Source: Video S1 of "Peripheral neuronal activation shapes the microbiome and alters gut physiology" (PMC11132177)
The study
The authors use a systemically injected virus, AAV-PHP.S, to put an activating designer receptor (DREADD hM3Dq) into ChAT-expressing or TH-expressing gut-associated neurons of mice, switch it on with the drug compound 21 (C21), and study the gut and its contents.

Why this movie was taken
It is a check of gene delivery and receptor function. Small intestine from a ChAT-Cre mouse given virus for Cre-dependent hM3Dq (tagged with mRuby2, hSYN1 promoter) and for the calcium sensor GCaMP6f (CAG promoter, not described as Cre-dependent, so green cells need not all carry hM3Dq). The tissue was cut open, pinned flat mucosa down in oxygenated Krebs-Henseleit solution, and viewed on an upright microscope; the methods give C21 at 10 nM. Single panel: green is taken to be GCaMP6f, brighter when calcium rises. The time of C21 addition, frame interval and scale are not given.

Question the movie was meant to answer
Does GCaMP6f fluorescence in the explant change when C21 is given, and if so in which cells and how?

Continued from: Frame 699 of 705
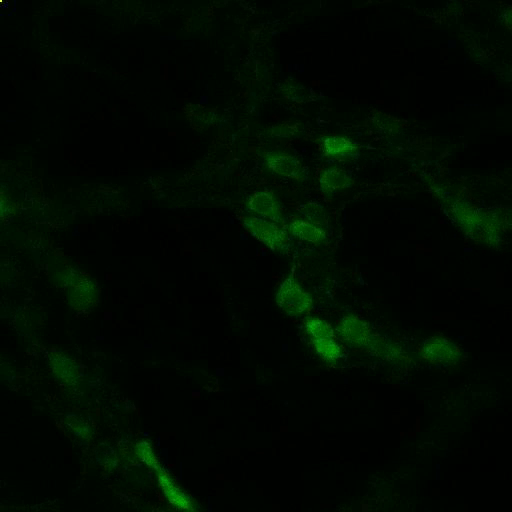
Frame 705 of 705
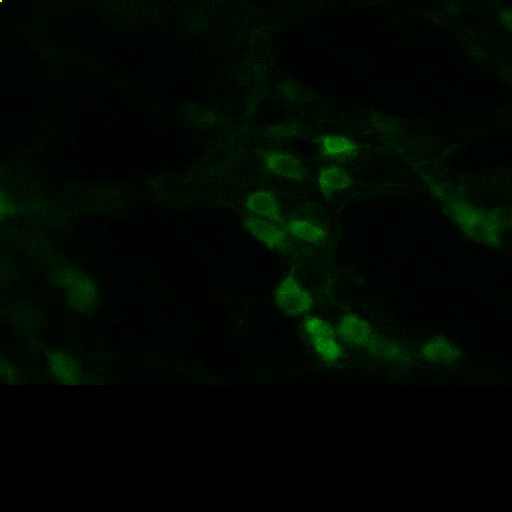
Several neurons lose calcium as the movie ends, each from a different starting point. GCaMP6f in the end neuron drops within a frame or two from a flare and then varies at a lower level. The tucked soma continues fading from a flash that had already peaked before the interval, so their declines are not evidence of shared input. The two raised tail somata beside the rounded neuron dim gently together by about a tenth, still well above their earlier level, while the oval neuron beside the tucked soma keeps its signal. Pumps and exchangers are probably clearing the loads left by recent firing.

The rounded neuron stays at its low level with a darker nucleus, so no new episode begins. The elongated cell and lower left-hand somata vanish only because the final image is incomplete, not because they lost calcium.

The movie ends with a few neurons acting together in the tail and others on separate schedules. It shows that they can produce calcium rises repeatedly, but not that C21 caused them.

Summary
Myenteric neurons form circuits that control gut muscle. Firing admits calcium through voltage-gated channels, Gq signalling can release more from stores, and pumps and exchangers clear it. GCaMP6f reports the balance. Times are frame numbers, because the interval is unknown.

At first, many cells fluctuated separately, including the tail's end neuron, which flared throughout most of the movie. Between about 145 and 175 the pattern changed. The rounded neuron, the tucked and topmost somata, the spindle-shaped tail soma and the small left-hand soma rose, while the ring-like soma, the paired somata beside the oval neuron, a tract soma and the upper left-hand soma dimmed and fell quiet. The rounded neuron stayed near the display limit to about 217; it and the tucked and topmost somata fell together around 270. The quiet cells recovered gradually from about 400, with a shared step in the paired somata at 509.

The rounded neuron had a second large episode (about 445 to 507) and a smaller one peaking at 567. From about 530 the tail somata beside it climbed, and with a third they peaked together near 633, 665 and 687. The oval and ragged neurons changed little. Brief defocus (43 to 47, 301 to 315) and tilts (near 247 and 475) confounded some smaller changes.

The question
The movie answers this partly. GCaMP6f fluorescence does change, in identifiable groups of neurons and not across the whole ganglion. The rounded neuron is clearest: compare frames 1, 165, 193, 397, 463 and 705. Brief rises appear in the tucked soma (7, 355, 473, 623, 693), the spindle soma (169, 221, 369, 683) and the end neuron (65, 193, 487, 625). For lasting change, compare the ring-like and paired somata at 117, 207 and 543, and the tail somata at 463 and 665.

Whether C21 causes these changes is not answered. The addition time is unmarked, transients occur from the first frames, mRuby2 is not shown to identify hM3Dq cells, and there is no receptor-free control. Cholinergic myenteric neurons in mouse colon also show spontaneous transients without any drug [PMC8365335].

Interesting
1. One group of neurons loaded calcium as another fell silent, with the midpoints of their changes at about 145 to 171. The silent cells were later sharp but still dim, so I am fairly confident this was not focus. A shift in synaptic drive, C21 arriving, or a response to stretch could cause it. Marking C21 addition, imaging mRuby2, and blocking spikes with tetrodotoxin or nicotinic transmission with hexamethonium would separate these.

2. The three tail somata rose late and peaked together. I am confident of the rise and of the joint timing, although touching cells share some light; whether the cause is common input or one cell driving the others is open. Stimulating one cell, or hexamethonium, would test it. By contrast, the tucked soma and the end neuron match no better than chance.

3. The rounded neuron's three main episodes became smaller. Its steady neighbours lost little signal over the same frames, so bleaching is an unlikely reason; receptor desensitisation or falling drive could explain it. I am confident of the episodes, less of the cause, and the first reached the display limit. Washing C21 out and giving it again, or blocking Gq selectively, would help.

